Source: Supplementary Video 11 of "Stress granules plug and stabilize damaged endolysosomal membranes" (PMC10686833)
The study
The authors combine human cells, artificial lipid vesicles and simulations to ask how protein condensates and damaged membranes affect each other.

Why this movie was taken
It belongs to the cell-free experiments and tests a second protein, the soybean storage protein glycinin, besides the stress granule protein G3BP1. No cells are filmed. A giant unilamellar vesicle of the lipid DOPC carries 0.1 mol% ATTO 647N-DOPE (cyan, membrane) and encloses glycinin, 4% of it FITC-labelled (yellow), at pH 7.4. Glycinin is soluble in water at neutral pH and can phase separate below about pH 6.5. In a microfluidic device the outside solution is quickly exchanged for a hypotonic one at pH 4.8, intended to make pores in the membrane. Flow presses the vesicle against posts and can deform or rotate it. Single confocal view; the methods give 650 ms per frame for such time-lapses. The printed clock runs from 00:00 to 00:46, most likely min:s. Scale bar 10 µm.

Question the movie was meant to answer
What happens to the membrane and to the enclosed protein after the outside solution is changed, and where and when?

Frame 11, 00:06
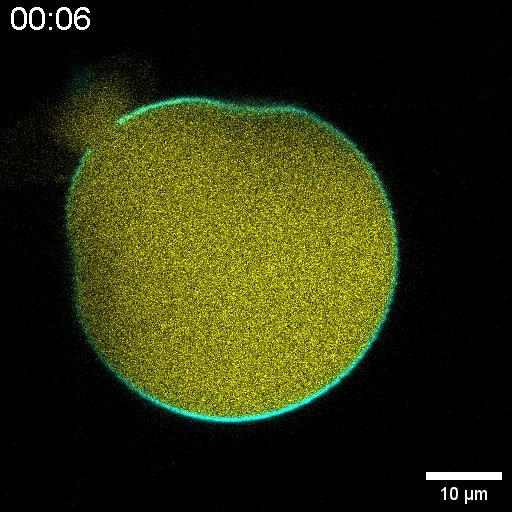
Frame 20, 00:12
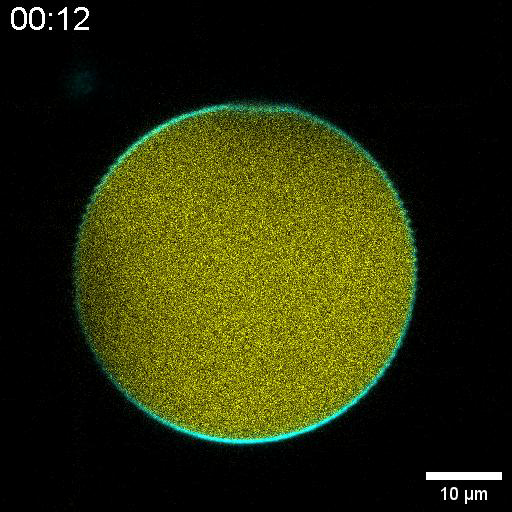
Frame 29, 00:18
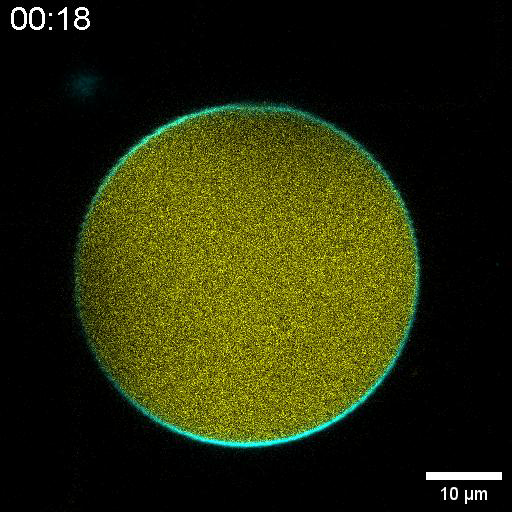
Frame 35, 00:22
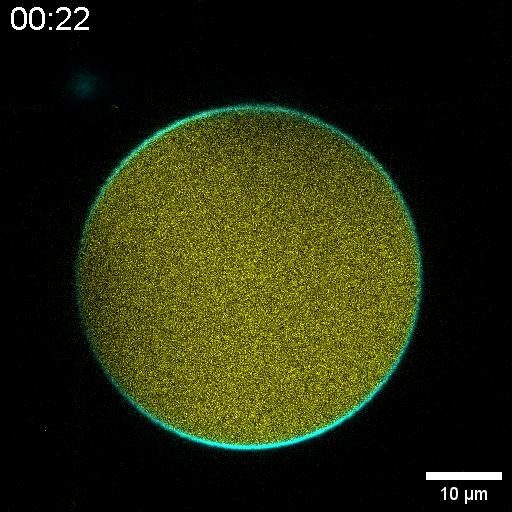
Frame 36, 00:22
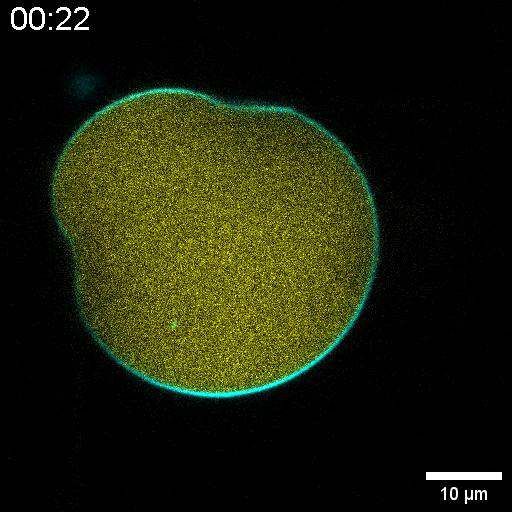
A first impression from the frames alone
Protein leaks as a smooth bright plume at the first rupture but as granular wisps at the second, so acid may not yet have arrived at the first. Escaping glycinin-FITC is a natural reporter of the outside solution. At 00:06 the plume is diffuse and readily visible. At 00:24 the protein outside is punctate and stringy. Glycinin should condense, and FITC should dim, in solution at pH 4.8. The smooth plume may therefore mean that the outside was still near neutral, or was mixing too briefly. That would explain the missing condensate at the first pore without outflow keeping acid away, and would weaken that pore as an internal control for sealing without a condensate. Faster outflow and less time to condense remain possible.

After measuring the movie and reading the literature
First leak smooth, later leak clumpy, same site
In one vesicle, protein escapes as a smooth cloud at the first burst and as clumps about 17 seconds later; the acid solution was probably already there, and the first hole may have stayed leaky and reopened, but no acid marker was used.

No pH or flow marker was used and only one glycinin vesicle was filmed, so what follows about acid is inference.

The leaked protein does look different at this vesicle's two openings. At frame 11 (00:06) glycinin pours through a clear gap at upper left as a smooth, bright cloud. In frames 37-39 a bright condensate sits at the right-hand pore with faint protein outside. Above 5 grey levels this protein is about twice as patchy as the first cloud in frames 37 and 38, but not clearly in frame 39, and dimming the first cloud artificially does not make it patchy. Below that level the movie's own dim glow looks equally patchy, so the faint haze that opens the second event in frame 36 cannot be classified. The brighter parts of the first cloud's remnant, in frame 12, stay mostly smooth.

Does the smooth cloud mean acid had not arrived? Probably not. Acid and hypotonic shock come in one solution, and the vesicle swells steadily from frame 1, at about 0.9% of its volume per second. In addition, unbuffered pH 4.8 water carries few protons compared with what 10 mg/ml protein can absorb (estimate), so fresh leakage would stay near neutral until diluted, and this cloud is gone within about two frames. The reader's alternative, too little mixing, survives; late or sheltered arrival is not excluded.

The first opening may still be a poor control for sealing without a condensate, for another reason. Before frame 11 the interior is even when measured in vesicle-centred sectors. Afterwards a dark wedge hugs the membrane in 14 of 22 frames, in four passes that alternate between lower right and upper left; the last leads to where the pore and condensate appear. It is darkest at the rim, as if outside solution still entered at one spot on a rotating vesicle. I put 60% on the first pore staying leaky and reopening. Against this, the wedge is out of view in 8 of 22 frames, its passes are uneven, no gap is seen between the openings, and dilution cannot be told from acid.

The paper plots this movie, mirrored, going from first pore to condensate without the interval (Extended Data Fig. 3l-m). Fig. 2 and Extended Data Fig. 4 do not show it. Repeated bursting and leaks that persist after visible closure, mainly in charged membranes, are known. Video 9 loosely repeats smooth plume first, condensate later. A dye in the incoming solution would settle the question.

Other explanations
1. Acid not yet around the vesicle at 00:06 (about 15%). For: smooth bright plume; no dimming before frame 11. Against: steady swelling in the solution that carries the acid. Not excluded: earlier osmotic mismatch, partial exchange. Tracer test cannot be run.
2. Acid on the free side, corner sheltered or filled with vesicle contents (about 25%; overlaps the best explanation). For: post geometry. Against: plume cleared within two frames.
3. Texture difference is only dimness or compression (about 10%). Tested: true below 5 grey levels, but above that frames 37-38 stay clumpier and thinned plume 1 stays smooth. For it: frame 39 is not clearly different.
4. Other imaging artefact (under 5%). The plume's sharp lower edge near y=182 is unexplained.
5. Two different pores, or a wedge made by a swallowed parcel of outside fluid, rather than one leaky site (about 40% together). Against: wedge path leads to the second pore; a parcel should blur within seconds but depth at frames 27 and 33 equals or exceeds frame 17. For: gaps in the track, no visible opening.

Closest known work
Nearest: PMC8188222 (opened by keyword), with PMC10919074 (opened by keyword): after a visible pore closes, submicroscopic leaks can persist for minutes, mainly in negatively charged or oil-containing vesicles. Same: leak after apparent closure. Differs: electric pulses; neutral vesicles there mostly reseal. PMC4197780 (opened by keyword): swell-burst-reseal cycles in hypotonic medium, pores about 1 s; no condensing protein. PMC10539446 (opened by keyword): FITC-glycinin condensates wetting DOPC vesicles, no rupture in passages read. Source PMC10686833 opened. What is left as new: a localised, rotating leak in one neutral DOPC vesicle that appears to mark where the condensate later forms.

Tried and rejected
Patchiness of the frame 12 remnant and frame 36 haze as evidence: fails the dim-glow control. The window p value of a check: overlapping windows, wisps too dim. Outside particles as a sign of earlier acid: one weak speck in frame 10, single ones or pairs in 12, 21, 22, 26, 27, 35; too few. Integrated leak of the second event: spoiled by vesicle movement. Segmentation of Video 9: failed in deformed frames. Post edge as cause of the plume's cut-off at y=182: edges lie near y=222 and 105.

